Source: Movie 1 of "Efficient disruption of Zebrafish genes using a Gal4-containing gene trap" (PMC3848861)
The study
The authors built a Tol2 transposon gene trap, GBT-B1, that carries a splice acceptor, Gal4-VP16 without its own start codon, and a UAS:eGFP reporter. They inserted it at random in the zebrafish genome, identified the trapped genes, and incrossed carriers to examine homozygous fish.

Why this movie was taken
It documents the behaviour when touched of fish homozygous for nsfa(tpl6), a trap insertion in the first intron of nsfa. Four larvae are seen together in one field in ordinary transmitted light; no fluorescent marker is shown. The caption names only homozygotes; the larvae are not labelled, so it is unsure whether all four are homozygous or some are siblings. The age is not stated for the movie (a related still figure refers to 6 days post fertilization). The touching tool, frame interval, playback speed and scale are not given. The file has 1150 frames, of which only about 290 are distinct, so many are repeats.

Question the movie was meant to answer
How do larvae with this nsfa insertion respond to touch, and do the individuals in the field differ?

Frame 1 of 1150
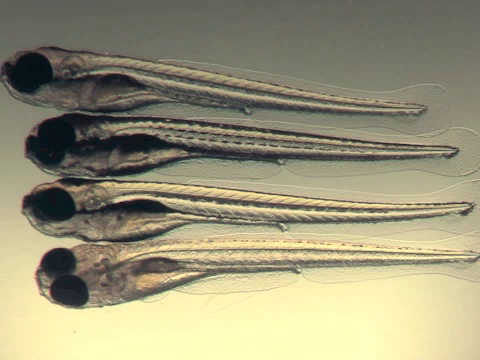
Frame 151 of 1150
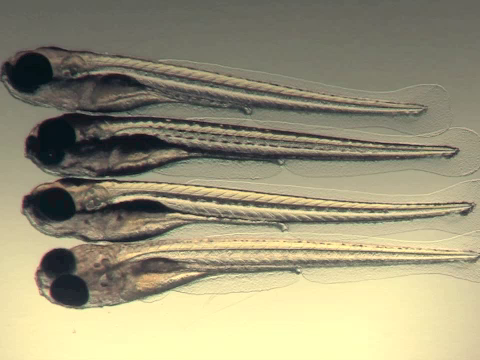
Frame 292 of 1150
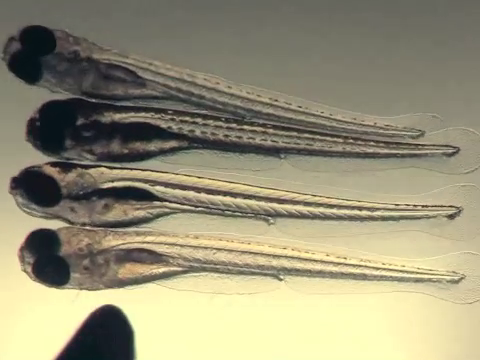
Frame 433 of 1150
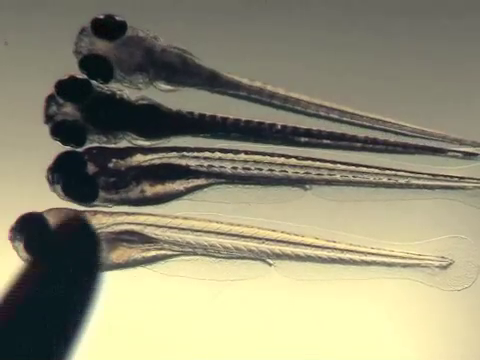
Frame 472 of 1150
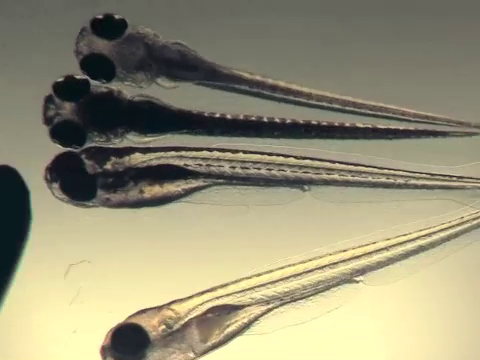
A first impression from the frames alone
Two pigment states among equally unresponsive larvae. Seen: with both eyes showing, the second and third larvae have heavy dark pigment on the head and back (512, 928, 1120), while the top (433, 928) and lowest (896-1120) stay pale. The field is dimmest at the top larva and brightest at the lowest, and both are pale, so the lighting gradient does not explain it. Known: melanin dispersal is under nerve and hormone control, and published nsf mutants stay dark on white. Inference: the dark pair may show the mutant pigment trait. The pale pair then needs explaining: genotype, residual NSF, nsfb compensation, background variation, or siblings that are anaesthetised. Pigment and touch response do not separate together here.

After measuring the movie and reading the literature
Pale mutants may carry a stock pigment mutation
Two of four larvae filmed as paralysed mutants are clearly paler than the other two, and the likeliest, though untested, reason is a separate pigment mutation carried by a line used in breeding, not a difference in how the trapped gene acts.

First, what is missing. The cause of the pigment difference cannot be tested from this movie: no larva is typed for brass, none is light-adapted, and the still that shows this experiment (Fig. S4A) was not available. The explanation below is inference.

What is seen is solid. Two of four larvae are dark and two pale. After dividing out the background, median head darkness at frame 1121 is 1.71 and 1.94 in the middle pair against 0.77 and 0.68 in the outer pair, and the class medians stay apart in all four frames measured. The gut roof differs too, although the top larva is intermediate there. The third larva looks paler at first only because of its angle.

The dark pair fit published nsf mutants, which are dark on white and have enlarged melanophores. The pale pair are the puzzle. None of the four has an inflated swim bladder, and the authors report that all paralysed embryos without one were homozygous. The allele leaves almost no normal transcript. Pale siblings or residual NSF are therefore weak explanations.

The paper supplies a simple alternative. Its tester line was deliberately homozygous for the pigment mutation brass, and trap lines, nsfa tpl6 included, were crossed to it. A recessive dilution allele could then segregate among homozygotes. The pale pair are diffusely brown rather than free of pigment.

The one other movie, of flr embryos, also shows two classes, 3 dark and 5 lighter of 8. In a repeat, six could be measured at nine time points: two dark embryos have eyes at 0.17 of background and four light ones at 0.25-0.31; trunk pigment follows the eyes, and length is similar, so a large age difference is not supported. A similar split in a different gene argues against an nsfa-specific cause.

Several findings go against this. Two pale of four exceeds the one in four expected, though chance allows it. The small trunk dots could be aggregated melanophores. Pale eyes look black in the nsfa movie but brown in the lighter flr embryos, so the two splits may not share a cause; the nsfa video is clipped and the ages differ. In Movie 2 the dark embryos covered more thresholded area and were often side-on, where the eyes overlap. The primer table lists no brass assay.

I put segregating brass at about 65%, variable melanosome dispersal among nsfa homozygotes at 15-18%, and the rest on other alleles, clutches or siblings. The claim covers only these four larvae. It is an ordinary stock-background caution more than a discovery: pigment here should not be read as an nsfa trait without typing brass.

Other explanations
(a) Melanosomes aggregated in the 2 pale and dispersed in the 2 dark nsfa homozygotes (variable expressivity, nsfb compensation), 18%. For: small trunk dots; black-looking eyes in all 4; nsfb rises in nsf mutants. Against: diffuse brown head, diluted gut roof, near-null allele, a similar split in flr embryos. Untested: nsfb levels, light adaptation. (b) Another segregating pigment allele or mixed clutches/ages, 11%. For: pigment varies among lines in Fig. 3, though that figure mixes ages and tpl6 is shown at 2 dpf. Against: only brass is named in the paper. (c) Pale larvae are immobile siblings, 5%. Against: 0 of 4 swim bladders; caption says homozygotes. (d) View or lighting artefact, about 1%. Against: background-corrected and seen from back and side.

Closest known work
Nearest: PMC2715394 (opened, passages): nsf s364/st53 mutants are dark on white from dispersed melanin, lack swim bladders and become paralysed, with partial nsfb compensation. Same: the dark pair. Different: no pale mutant class in the passages read. PMC3207842 (opened, passages): nsf mutants paralysed with enlarged melanophores. PMC3848861 (source, opened): brass tester; mixed pigment not discussed. PMC8997128 (opened, passages): zebrafish albinism models, so recessive melanin loss is a known kind. PMC4270065 (opened): oca2, no help on brass. Left as new: only that 2 of 4 filmed nsfa tpl6 larvae are pale.

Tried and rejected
Eye darkness in Movie 1: clipped, uninformative. Colour ratio of absorbance: confounded by yellow light and clipping. Trunk-dot absorbance: too low and orientation-dependent to separate aggregation from dilution. Column profiles: merged neighbouring larvae. Movie 2 repeat: two of 8 embryos merged with edge shading at the looser threshold, so their length and trunk values were discarded; one of these (dark, left side) separated at only one time point, 177 px long and trunk 0.54, length also unreliable. One light embryo in a check is cut by the frame edge. Literature searches for the brass larval phenotype found none.

